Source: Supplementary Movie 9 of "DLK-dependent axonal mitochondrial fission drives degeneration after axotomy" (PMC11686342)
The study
The authors cut single axons of human iPSC-derived glutamatergic neurons (i3Neurons, WTC11 line) in culture with a laser, film how the axons, mitochondria and cell bodies respond, and test which signalling proteins are involved.

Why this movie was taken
It is part of the basic description of the injury response, following cell bodies after axotomy. No mutation or drug is mentioned. Red is most likely cytoplasmic mApple, which fills the labelled neurons; others may be present unlabelled. Single panel. In the matching figure one neuron was axotomized and the other was uninjured; this may be the same field, but no mark here shows which is which. The cut site is not marked. 14 frames; the clock runs from 00:00 to 00:13 hrs, probably one frame per hour. Scale bar 25 µm.

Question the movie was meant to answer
What, if anything, happens to the cell body of a neuron in the hours after its axon is cut, and when, compared with an uninjured neighbour?

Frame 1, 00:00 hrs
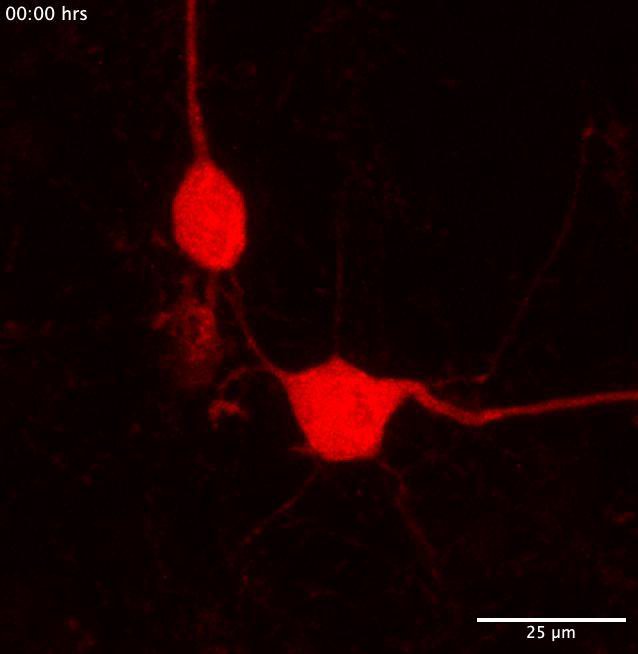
These are two human iPSC-derived glutamatergic neurons, each with a cell body that makes most of the proteins its axon and dendrites need. Microtubule motors carry supplies outward along the axon and bring organelles and signals back. Cutting the axon interrupts that traffic, admits calcium at the wound and separates the soma from its distal branches. In other neurons, calcium and retrograde kinase signals such as DLK reach the soma and can trigger regrowth or death [PMC6882250]. The experiment asks whether the soma here responds within hours, and whether an uninjured neighbour stays stable.

At the start, both neurons look structurally intact. The presumed mApple fills each soma evenly and continues into the neurites, as expected of a freely diffusing protein held in by an unbroken membrane. One soma is a compact oval, about 12 by 18 µm, with one thick process and finer ones at the opposite pole. The other is broader and angular, its corners drawn out into several thin neurites, probably dendrites, and one thick process that may be its axon. Neither soma shows blebbing or fragmentation. The faint, patchy body under the oval cell's lower pole holds a tubular mitochondrial network in the companion mito-GFP film of this same field, so it is living cytoplasm, perhaps a flattened branch of the oval cell or a weakly labelled neighbour. Nothing yet reveals which neuron was cut.

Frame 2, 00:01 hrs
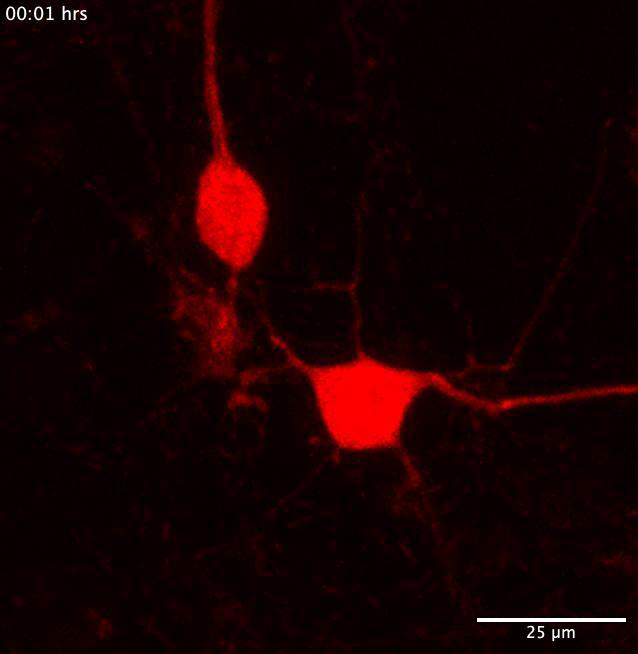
Over the first hour both neurons stay alive and intact, but the angular one begins to differ slightly. Its soma is a little shorter, its upper edge is flatter, and the root of its thick process is thinner, while the mApple fill looks brighter and more even. The oval soma keeps its size and brightness, so a general rise in exposure is unlikely. One possibility is that the angular soma is starting to contract, probably through actomyosin tension or water loss, which would concentrate the cytoplasmic protein. A focus change could produce much the same look, so one interval cannot settle it.

The angular cell's upper neurite now shows a side branch about 8 µm long. Dendrites can extend filopodia or branches that quickly, though this one may only have come into focus. The oval soma tapers more sharply into its lower process, a minor reshaping. Neither membrane blebs or leaks its fill, so there is no sign of death, and the cut neuron remains unidentified.

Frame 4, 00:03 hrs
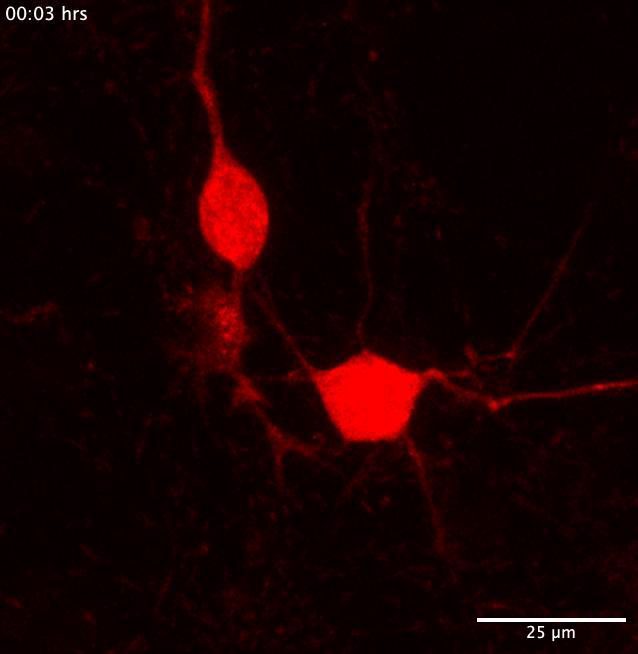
The angular neuron is drawing in its corners and becoming more compact, while the oval soma keeps its size. Over two hours the angular soma with its corners narrows from roughly 22 to 19.5 µm and loses about a tenth of its area; its upper edge peaks more sharply at the dendrite root, and its thick process thins slightly. Cortical actomyosin tension, or loss of microtubule support at the neurite bases, could do this, but either neuron could be the cut one. In the companion mito-GFP film of this field, the angular soma's fine mitochondrial tubules have clumped by 00:03, becoming about a third thicker, while the oval soma's stay tubular. That separates a stressed cell from a steady one and makes a mere focus change unlikely. Nearly half of the angular soma is at signal saturation, so mApple concentration cannot be followed there.

The side branch on the upper neurite is gone within an hour, so it was a short-lived exploratory branch or a neurite passing through focus. Below the oval cell, a branched process now reaches about 20 µm past the faint body, probably extending from a claw-shaped ending that already lay there, though its origin is hidden. The oval cell's thick process has also kinked, suggesting slack or a local pull. Neither soma blebs.

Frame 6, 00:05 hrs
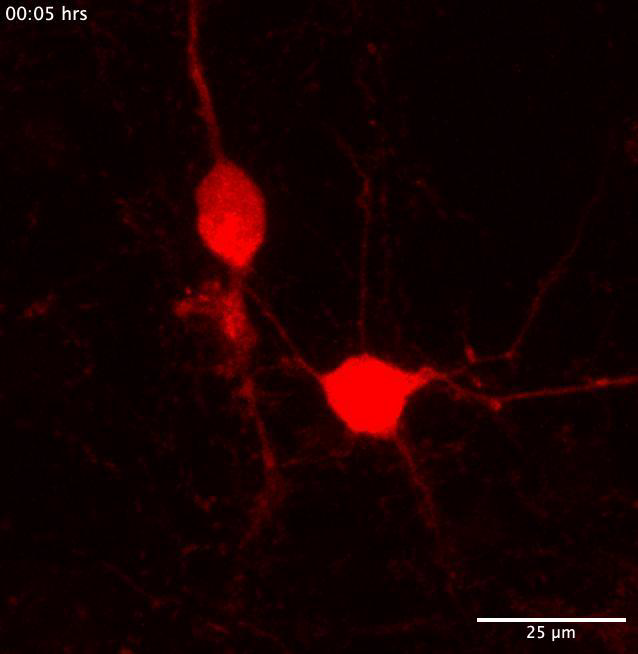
The angular neuron's soma keeps shrinking and rounding while its neurites stay attached, so contraction now looks like a sustained trend. Its main body shrinks from about 17 by 15 µm to 15.5 by 14 µm, having lost nearly a third of its starting area; the lower corners round off, and the thick process leaves from a tapered cone and dims by about a quarter. The wavy upper neurite is pulled straight, suggesting that the soma is tugging on it, probably through actomyosin tension, though water loss could also contribute. Timing over hours would suit a retrograde injury signal, but the cut cell is still not identified.

The oval soma nearly keeps its size, but its even fill divides gradually into a dimmer upper part and a brighter lower part. In the companion mito-GFP film its mitochondria, still tubular, gather in that lower half, so this looks like organelles and cytoplasm moving to one side of the cell, probably around the nucleus. The process below it straightens and reaches about 10 µm further. The faint body condenses and extends an arm. A fork now shows on the angular cell's upper neurite, but about 30 µm from the soma, far beyond the earlier side branch, so it is a separate branch point.

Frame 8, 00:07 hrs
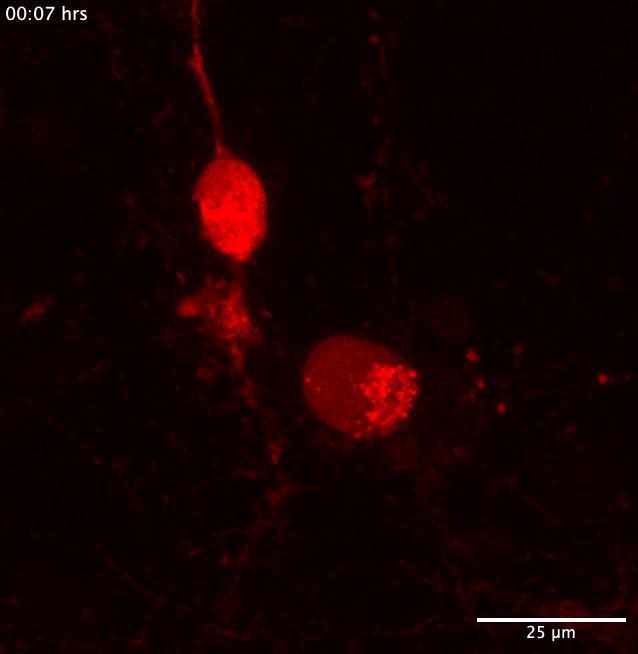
The angular neuron dies over these two hours: its slow contraction gives way to swelling, and its plasma membrane begins to leak. By 00:06 its soma has dimmed below saturation and begun to enlarge, while the thin neurites fade and the thick process persists with beads. By 00:07 the soma is a sphere-like body about 20 by 17 µm, more than half of its diffuse mApple is gone, the thick process has collapsed into scattered dots, and a faint round bleb about 9 µm wide lies beside it. Failing ion pumps would let water in, and a permeable membrane would release the soluble protein, so this looks like lytic death, possibly late after an apoptotic start. Bright granules remain clustered toward the former thick process. They largely coincide with rounded, clumped mitochondria in the companion mito-GFP film of this field, so they are mostly a collapsed mitochondrial mass, holding mApple or adding some GFP spill-over. A few dots along the former process have no mitochondrial signal and may be lysosomes or aggregates. The smooth dim region holds few mitochondria, as expected of a membrane balloon.

The oval neuron keeps its size, though its fill turns patchier and its thick process dims by about a fifth. Its survival argues against field-wide damage. The earlier shrinkage now looks like a prelude to death, making the angular cell the likelier cut one, though unproven.

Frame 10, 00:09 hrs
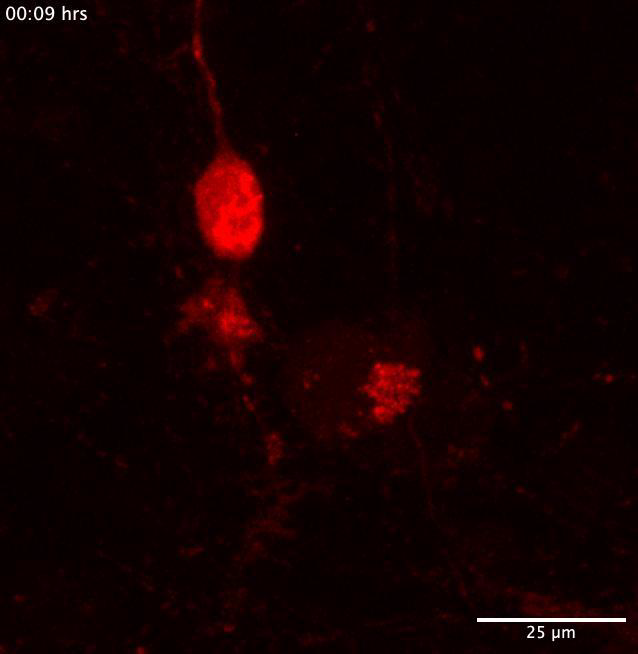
The dead neuron is now emptying and ballooning into a ghost. Its outline grows from about 20 by 17 µm to 23 by 20 µm, mostly by 00:08, when another faint lobe bulges beside the granules as the earlier bleb fades. That much swelling would dilute the mApple only modestly, yet the diffuse signal roughly halves each hour, so soluble protein must be leaving through a failing membrane. Bleaching is unlikely because the oval soma loses less than a tenth of its signal. A steady loss over hours suits leakage through small pores better than a single tear, and the growth and lobes favour a membrane balloon over a swollen nucleus.

The granular cluster stays put and tightens slightly as the soluble protein drains, as expected if it is the mass of collapsed mitochondria and insoluble residue rather than free cytoplasm.

The oval neuron keeps its soma size, without swelling or leaking, though its thick process goes on dimming a little. Its fill is more coarsely mottled: the bright patches lie over mitochondria that, in the companion mito-GFP film, are now gathering into thicker bundles. Whether this is stress is unclear.

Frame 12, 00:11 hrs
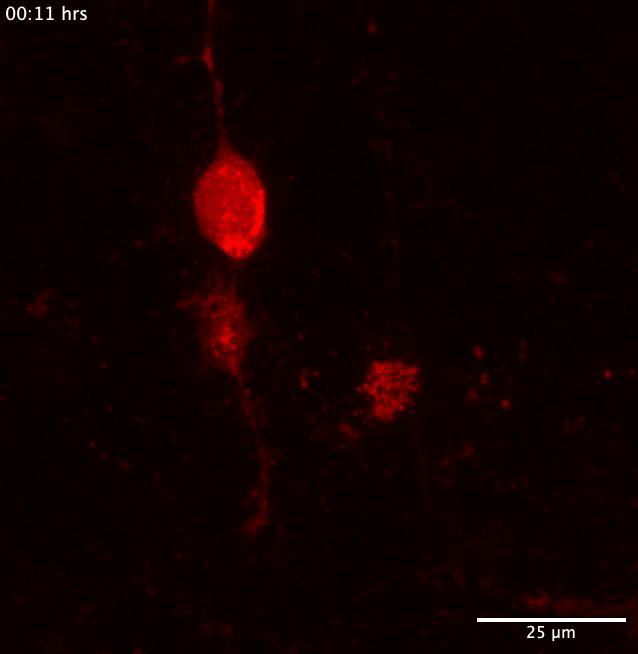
The dead neuron loses the last visible soluble contents of its balloon, leaving mostly insoluble or enclosed remains. The ghost still seen at 00:09 has only a trace left at 00:10 and none by 00:11. This continues the earlier steady decline, somewhat faster, so progressive leakage explains it without a sudden burst, though widening membrane gaps may contribute. The membrane is unlabelled, so an empty envelope could persist unseen. Only dots remain along the former thick process, and a faint thin neurite below the cluster fades further. The granular cluster, about 10 µm across, dims slightly but barely moves, so it is probably tethered to the substrate or held in a cross-linked residue.

The oval neuron keeps its soma size, but its thick process loses half or more of its signal while the soma loses only about 15%. The process is therefore thinning or draining, or tilting out of focus, rather than just bleaching with the rest of the cell. Its coarse mottling has given way to a smooth, dimmer zone bordered by brighter cytoplasm, possibly the nucleus inside a ring of mitochondria. Below it, the faint body lengthens and a continuous process runs from it for about 25–30 µm; whether both belong to the oval neuron is not resolved.

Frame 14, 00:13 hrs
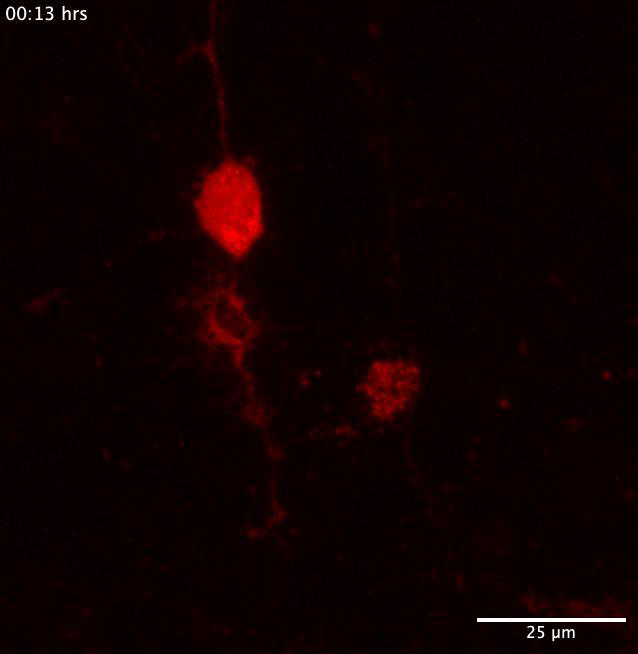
The dead neuron is now a stable residue, while the surviving oval neuron's soma begins to contract. Its soma shortens by about 2 µm and loses about a fifth of its area, mostly in the last hour, becomes more angular and fills more evenly with mApple. Its thick process, already much thinner than at the start, dims further. The broad taper into that process, still present at 00:12, gives way to a thin root, and short fringe-like projections appear at that end. The angular neuron began its decline similarly, so this may be early contraction through actomyosin tension or water loss. A focus change or harmless remodelling is also possible, and its membrane still holds its fill.

Below it, the faint body opens from a mesh with small holes into a ring around a dark space about 6 µm wide, perhaps a vacuole, a nucleus or a gap between spreading processes. The granular cluster dims only slightly.

Over 13 hours, one soma contracts by about a third in five hours, swells by seven and empties by ten to eleven, while its neighbour keeps its membrane intact but slowly loses signal from its thick process. This fits delayed death after axotomy, if the angular cell was the cut one.

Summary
A neuron's soma supplies its axon and dendrites, and retrograde transport tells it about their condition. In other neurons, axon injury can send calcium and kinase signals such as DLK to the soma, leading to regrowth or death [PMC6882250]. Here one of two neurons dies in stages. At 00:00 its angular soma evenly holds the presumed mApple. From 00:00 to 00:05 it contracts by about a third in area and rounds, while its neurites stay attached and its thick process thins. In the companion mito-GFP film of this field its mitochondria clump by 00:03. By 00:06 it starts to swell and lose signal; by 00:07 it is a dim sphere with a granular cluster, and its thick process is reduced to dots. It balloons until 00:09 while its soluble mApple roughly halves each hour, reaching a trace by 00:10 and nothing by 00:11, which points to a leaking plasma membrane. The granules, largely collapsed mitochondria, remain at 00:13. Shrinkage followed by swelling could be apoptosis ending in secondary necrosis, but no death marker was used. The oval neuron keeps its soma and fill throughout, although its thick process fades steadily and its soma contracts at the end.

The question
The movie answers this partly. It clearly shows that one soma dies within hours beside a surviving neighbour: contraction shows from the first hours to 00:05, collapse between 00:05 and 00:07, and loss of soluble contents by 00:10–00:11. If the angular neuron was the cut one, its death is delayed, which would suit a signalled process better than immediate damage. The cut site and the cut cell are unmarked, however, so linking axotomy to death rests on the study design. One cell of each kind cannot exclude spontaneous death or phototoxicity, though the neighbour's survival argues against field-wide damage. That neighbour is not wholly stable: its thick process loses most of its signal over the movie and its soma loses about a fifth of its area by 00:13, leaving its longer-term fate open.

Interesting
First, a granular cluster stays bright after the soluble pool leaks out (00:07–00:13), and it largely overlies clumped, rounded mitochondria in the mito-GFP film. mApple may be trapped among or bound to them, or some GFP signal may spill into this channel; the constant ratio between the two signals keeps spill-over open. A few dots without mitochondria could be lysosomes, though mApple dims in acid [PMC9556823], or aggregates. I am fairly confident of the overlap, not of what holds the label. Single-colour controls and LAMP1 labelling would test this.

Second, contraction lasts hours, whereas the change to swelling and leakage takes one or two, and mitochondria clump before the collapse. In a neuron-like cell line, shrinkage and mitochondrial fragmentation can still be reversed until cytochrome c is released [PMC10329692], so the slow phase here might be a reversible one before commitment. I am confident of the sequence, not of the mechanism. A caspase reporter, cytochrome c-GFP, a membrane-impermeant DNA dye and faster imaging, with and without caspase or DLK inhibitors, would test it.

Third, the oval neuron's thick process fades far more than its soma, mostly between 00:03 and 00:12, and the soma then contracts as its mitochondria thicken. This could be remodelling, slow degeneration or a response to its dying neighbour, and it means this cell cannot be assumed to be the uninjured one. Confidence in the cause is low because focus may contribute. Longer z-stack imaging of known-uncut neurons, near and far from dying cells, would distinguish these.

